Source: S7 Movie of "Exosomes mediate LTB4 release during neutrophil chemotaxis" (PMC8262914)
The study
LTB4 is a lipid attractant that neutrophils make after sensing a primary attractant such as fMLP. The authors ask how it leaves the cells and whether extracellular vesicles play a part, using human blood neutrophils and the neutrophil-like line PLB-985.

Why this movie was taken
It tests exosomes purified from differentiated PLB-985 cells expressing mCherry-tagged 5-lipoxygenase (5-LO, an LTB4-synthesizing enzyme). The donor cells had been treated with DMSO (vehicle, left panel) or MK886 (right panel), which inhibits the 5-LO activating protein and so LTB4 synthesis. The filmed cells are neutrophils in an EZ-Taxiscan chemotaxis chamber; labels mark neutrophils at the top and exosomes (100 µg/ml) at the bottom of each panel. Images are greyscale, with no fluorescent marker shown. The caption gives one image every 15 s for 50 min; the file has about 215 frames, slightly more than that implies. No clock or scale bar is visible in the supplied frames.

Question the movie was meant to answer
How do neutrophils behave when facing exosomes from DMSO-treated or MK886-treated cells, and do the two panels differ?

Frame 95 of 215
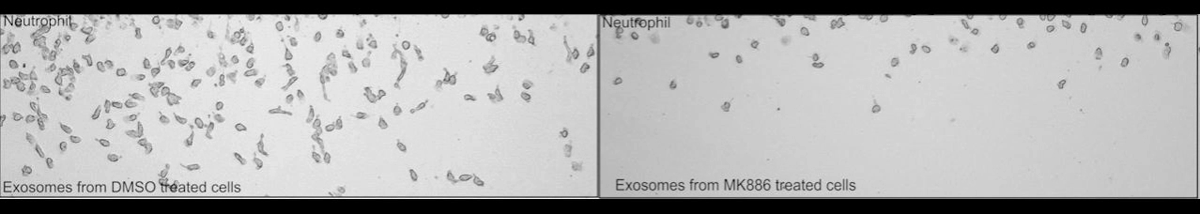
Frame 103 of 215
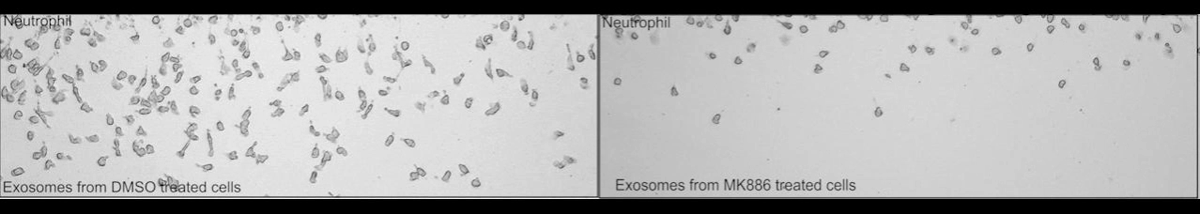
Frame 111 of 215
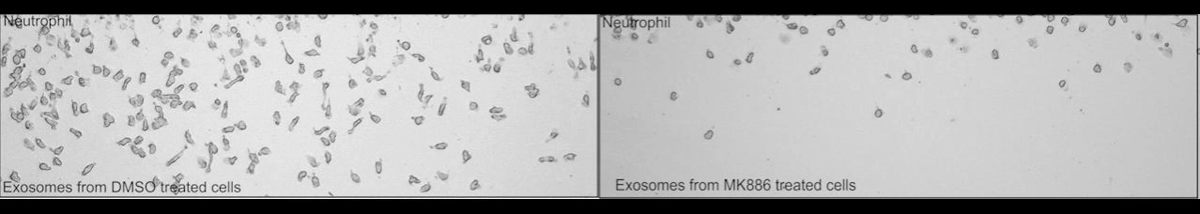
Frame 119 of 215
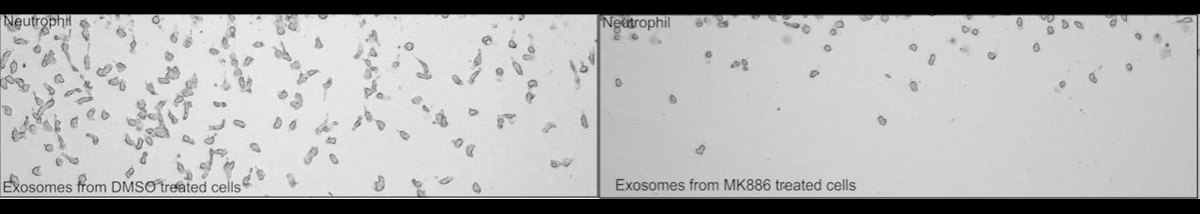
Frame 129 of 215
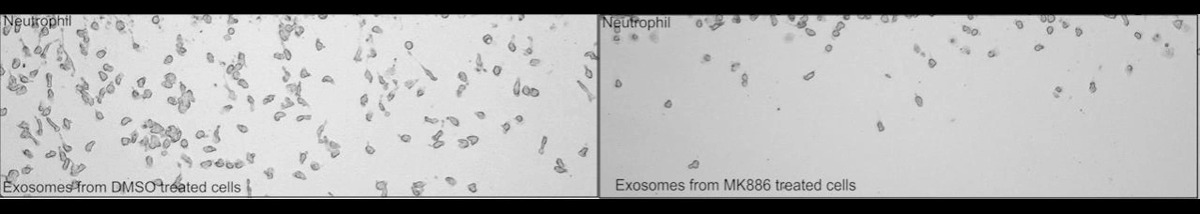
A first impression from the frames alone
MK886-side crawlers seem to speed up near the exosomes, whereas DMSO-side leaders slow down. By approximate position, the MK886-side cells that cross cover more ground per frame in their last stretch than in mid-channel. For example, one does so after about frame 159 and the slow one after about frame 185. DMSO-side leaders instead linger just short of the edge. From established gradient sensing, a weak source would guide best close by, while a strong one could saturate receptors there. If real, this opposite trend argues for a residual attractant in the MK886 exosomes over unguided spreading, and for saturation on the DMSO side. These are inferences from few cells, and time and position are confounded.

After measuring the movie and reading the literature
Few cells speed up near weak exosomes
Two of the four neutrophils that cross toward LTB4-poor exosomes clearly move faster near the source, while many cells facing LTB4-rich exosomes slow down near it; neither a position effect separate from time nor receptor saturation is established.

Neutrophils were filmed crossing a narrow channel toward exosomes with normal LTB4 (DMSO donors) or little LTB4 (MK886 donors). The first reader saw MK886-side crossers speed up near the source and DMSO-side leaders linger.

What failed comes first. If the weak exosomes guided cells better closer in, cells that had not yet crossed should also quicken as they advance. The 22 usable non-crossers do not (slope 0.04, within the shuffle null). The effect rests on four cells chosen because they crossed: two accelerate clearly (1.57 to 2.01 and 1.09 to 1.81 px/frame), the slow one perhaps (p=0.065), the first to cross not at all. Most of the pooled rise is selection, since only fast cells get near the exosomes. The comparison with buffer near the source cannot be made, because buffer cells do not get there.

The DMSO-side lingering is real. Cells hover close to the edge for many frames, and before a splice at frames 152/153 velocity toward the source halves from mid-channel to edge (0.90, 62 tracks; 0.45, 17 tracks). Speed falls; a loss of direction is not resolved. Yet the earliest arrivals were still fast, and later everything slows at every distance. Leaders slow in the last leg in almost every panel, so this alone is not special.

Other movies give a mixed answer. One of two exosome panels speeds up within cells (S5), the other (S6) matches selection alone. Neither slows near the edge. LTB4 itself gives opposite slopes in two recordings. The S5 dose is labelled 25 but captioned 100 ug/ml, so no dose series can be trusted.

Some remaining attraction is likely: 9 MK886-side tracks pass mid-channel, against 1 in buffer and 0 with the receptor blocked, and leftover LTB4 is plotted in Fig 3A. The advance over buffer at matched distance is not significant without the crossers. The paper already states weak activity.

Saturation is inference. A published model predicts random orientation near a strong source, but what changes clearly here is speed, and time-dependent slowing fits at least as well. What is left as new is a description of speed by position in one recording per condition, with about five-fold unequal cell loads. It is a modest, mostly ordinary result.

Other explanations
1. Selection of fast cells: for, the null gives about two thirds of the pooled MK886 slope and all of S6's, and non-crossers show nothing; against as the whole story, cells C and D. Main part of the MK886 trend, about 75%. 2. Gradient flattening, attractant decay or adaptation with time on the DMSO side: for, slowing at all distances after about f100; against as sole cause, near/far contrast in f75-100 (1.17 at 25-45% vs 0.38 near edge, only 5 tracks near) and the within-cell slope allowing for linear time. About 45%. 3. Receptor saturation or desensitization near a strong source: for, no slowing in the S5/S6 exosome panels at lower labelled doses; against, speed rather than direction falls clearly, LTB4 100 nM has opposite slopes in two movies, and the S5 dose is labelled 25 but captioned 100 ug/ml: if 100 is right, one dose gave both patterns. About 25%. 4. Crowding or LTB4 made by the crowd: against simple crowding, equally crowded S5 LTB4 keeps speed (1.63 mid, 1.73 near) and directness 0.86; self-made LTB4 untested. About 20%. 5. Unguided spreading of a few unusually motile cells in the MK886 panel: for, non-significant advance without the crossers; against, penetration counts above. About 30%. 6. Late general speeding-up with time: against, MK886 time slope -0.21 [-0.37,-0.07]. About 5%. Rivals overlap and do not sum to one.

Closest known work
Nearest: PMC8262914 (opened): same movie; reports weak remaining activity and plots remaining LTB4. Left as new: only the speed-by-position description. PMC3084714 (opened): simulation in which desensitizable cells orient at low ligand but randomly near the source; resembles the saturation idea, but it is a model with a fixed speed, and our clear change is in speed. PMC3897492 (opened): neutrophil oscillation between opposing sources; different geometry. PMC5789854 (opened): directional LTB4 migration, about 10% fewer cells migrating at 100 than 10 nM, velocities declining over time in uniform fMLF/IL-8; no speed-by-distance seen in passages read. PMC3115979 and PMC9630475: search openings only, not opened.

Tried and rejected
Pooled speed-distance curve as proof: mostly selection. First 'non-crosser' slope of 0.41: withdrawn, contaminated by crossers; clean value 0.04. Nominal p=0.04 for MK886 over buffer: weakened to 0.059 on clean tracks, 0.19 without crossers. 37 buffer tracks past mid-channel: stray tracks at the frame edge; clean count 1. Leaders-only test: leaders slow in their last leg nearly everywhere (faster in 3/12 DMSO, 5/12 S5 exosome, 3/12 S6 exosome, 3/12 and 2/12 LTB4, 1/12 fMLP; 2/2 MK886), so slowing leaders are not DMSO-specific. 'Loss of direction' on the DMSO side: narrowed to slowing, since directness intervals overlap. Tracker locked onto label text below y 158; crossers re-tracked with label subtraction. No drift or duplicated frames found.

